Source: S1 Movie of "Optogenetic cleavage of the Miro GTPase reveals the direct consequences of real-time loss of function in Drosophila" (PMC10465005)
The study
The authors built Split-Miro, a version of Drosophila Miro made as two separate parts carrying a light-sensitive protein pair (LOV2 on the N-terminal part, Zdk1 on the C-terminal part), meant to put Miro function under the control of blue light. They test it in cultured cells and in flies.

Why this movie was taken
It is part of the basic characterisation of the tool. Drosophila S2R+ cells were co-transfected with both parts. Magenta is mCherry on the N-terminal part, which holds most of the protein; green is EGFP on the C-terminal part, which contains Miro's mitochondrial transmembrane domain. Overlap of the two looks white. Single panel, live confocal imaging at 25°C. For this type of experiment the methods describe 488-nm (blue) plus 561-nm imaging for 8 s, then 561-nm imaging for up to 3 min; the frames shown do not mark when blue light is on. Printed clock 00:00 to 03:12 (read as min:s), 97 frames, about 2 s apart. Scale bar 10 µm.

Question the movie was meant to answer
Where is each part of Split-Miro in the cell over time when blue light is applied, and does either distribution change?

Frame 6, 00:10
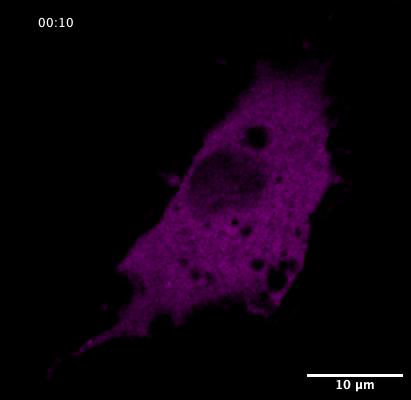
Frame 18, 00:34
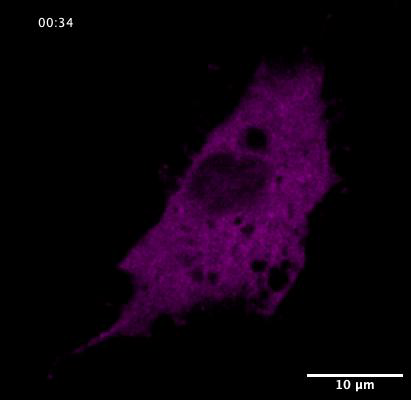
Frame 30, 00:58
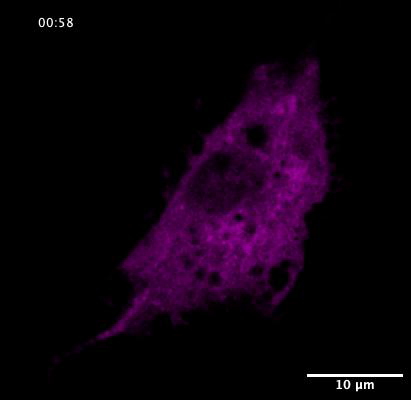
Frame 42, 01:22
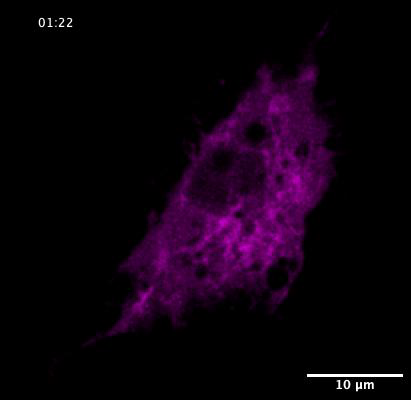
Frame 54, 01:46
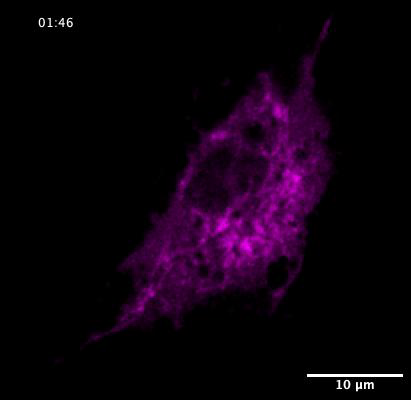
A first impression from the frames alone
Return of the N-terminal part starts with a lag and seems slower than LOV2 refolding with excess binder predicts. Seen: mCherry stays almost uniform from 00:10 to about 00:26, is faintly mottled by 00:34, and is clearly gathered by 00:58; my earlier estimate put half-return 80-90 s after blue light ended. Established: single-step LOV2 refolding should be fastest at the start. The roughly 80 s time constant cited in the summary for isolated LOV2 implies a half-time near 55 s. Inference: if binding-competent N-terminal protein exceeded anchors, anchors would refill earlier than LOV2 itself recovers, which makes the delay more puzzling. The companion recording with a pulse of about half a second returned in roughly 30 s, so return may depend on light dose. Candidates are a second slow step, such as binding to other partners or cooperative recapture of Miro assemblies, or residual light. A nonlinear contrast measure or a detection threshold could also create an apparent lag.

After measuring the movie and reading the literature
Light-released Miro may return after a short lag
In three filmed cells, the freed part of Miro gathers back on mitochondria slowly at first and then faster after blue light stops, though one of three cells shows no lag in the fitted cytosol curve, and two ordinary slow steps would be enough to explain it.

Two things come first. No movie lacks Miro, grades the light or changes LOV2 cycling, so cause is untested. And the lag is weaker than the first reader saw: in the bleach-corrected mitochondrial signal it is present in 3 of 3 cells, but in the fitted cytosol in 2 of 3, and without bleach correction in 1 of 3.

Blue light frees the N-terminal part of Miro from mitochondria; in darkness it comes back. In the main movie, cytosolic mCherry still rises when green imaging stops at 00:08 and peaks near 00:14. About 9% has returned by 00:34, 25% by 00:58 and roughly half by 01:40. A gentle start fits better than a single exponential (exponent 1.65 corrected, 1.88 raw; bootstrap p=0.035 and 0.005), yet a stricter test leaves the corrected trace undecided, and only 4 of 16 cytosol patches support a lag alone. Whole-cell contrast, nearest to what the eye judges, roughly doubles it. There is no dead period: the mitochondrial pattern is faintly back by about 26 s. In the pulse movie one cell shows a cytosolic lag and the other does not.

Is something beyond LOV2 recovery needed? For the main cell, a second step would help, but it need not involve Miro. A mitochondrial LOV2/Zdk pair without Miro recaptures at 0.027 per second, and purified LOV2 recovers with a time constant of 55 s. In series these predict 10% and 50% return at 18-26 and 58-78 s, against 18-24 and 77-90 s observed. Scarce anchors do not guarantee early refilling if capture is slow. These rates are borrowed, and LOV2 in cells can relax much faster.

The paper plots most of this. Its mean half-time for this protocol is about 53 s, so this cell is slow rather than typical, and that mean curve shows no clear lag. The pulse curve, with mean 19 s, does bend like a lag, undiscussed. The reviewers were told the two designs' kinetics are very similar. Dose may contribute, but anchor tagging differs and nominal power times duration is close, so this cannot be told.

What remains new is small: a slow start in three cells, with an ordinary sufficient explanation. A Miro-free pair at matched light and anchor level would decide.

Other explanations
1. Measurement only (contrast, bleach correction, gamma, mitochondrial movement). For: contrast n=3.7 against cytosol 1.65; the S2 lag in cytosol vanishes without bleach correction, S2 cell 0 cytosol has none, only 4 of 16 tiles support one, and the thinned main-cytosol test is undecided. Against: main raw cytosol p=0.005; corrected mitochondria in 3 of 3 cells; S1D Fig means bend the same way. 0.25 as the whole explanation.

2. Miro-specific slow step (assemblies, partners, several LOV2 all needing to be dark). For: n near 2 in some traces; Miro clusters reported (PMC6764964, abstract only); pi-EB1 authors say kinetics may differ for monomeric proteins. Against: no Miro-free comparison; ordinary capture gives the same curve. 0.08.

3. Light dose sets the return rate (about speed, not exclusive of the above). For: paper mean half-times about 53 s (8-s protocol) and 19 s (570-ms pulse), read from figures. Against: the C-terminal part also differs (EGFP-tagged or untagged), and nominal power x scan time is alike (2.4 and 2.3 %.s), with area and dwell unmatched. Cannot tell; 0.3 that dose contributes.

4. Residual blue light. Green absent from display after 00:08 and return near complete. 0.05.

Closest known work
Nearest: PMC8313864 (opened in part): Zdk-fluorescent protein released from and returning to mitochondrial TOM20-LOV; dark capture 0.027 per s, off 0.019 per s. Same chemistry, orientation swapped, no Miro, human cells; the passage read does not discuss a lag. Left as new: only a slow start seen in 3 cells of the Split-Miro version, already visible as points in S1D Fig.

PMC10465005 (source; opened): recovery curves and half-times plotted, lag not discussed.

PMC3867380 (opened in part): purified AsLOV2 recovers as a single exponential, tau 55 s; cites 60-80 s.

PMC7547724 (opened in part): LOV2 actuators in cells relax up to 11-fold faster than spectroscopy predicts.

PMC12550436 (opened in part): LOV2/Zdk1 release depends on laser power and duration; cites about 9 s half-life and 55-81 s reversion.

PMC9917429 (opened in part): kinetics may differ for monomeric proteins.

PMC6764964 (abstract only): Miro clusters. PMC5137947, tried from memory as the LOVTRAP paper, was unavailable.

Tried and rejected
- Strict dead time: rejected; pattern slightly back by about 26 s.
- Contrast as a kinetic measure: exaggerates the lag.
- First AIC gaps as evidence: they ignored autocorrelation; replaced by a thinned test (undecided for corrected main cytosol) and a bootstrap (p=0.035). The bootstrap takes its noise from the lag model's residuals, which favours the lag.
- Pooled S2 lag (n=1.5): split by cell, cytosol gives 0.93 and about 1.8-2.0.
- Saturation and drift: too small in the main movie. S2 pre-light mitochondria are 47% saturated; printed S2 clock is 1 s per frame while Methods say 0.5 fps, so S2 absolute times are uncertain.
- 'Excess N must refill early': fails in simulation when capture is slow.
- Single exponential with fixed tau 80 s: bad fit in main movie and pooled S2 cytosol.
- '8-s protocol is simply a larger dose': nominal power x time is similar.

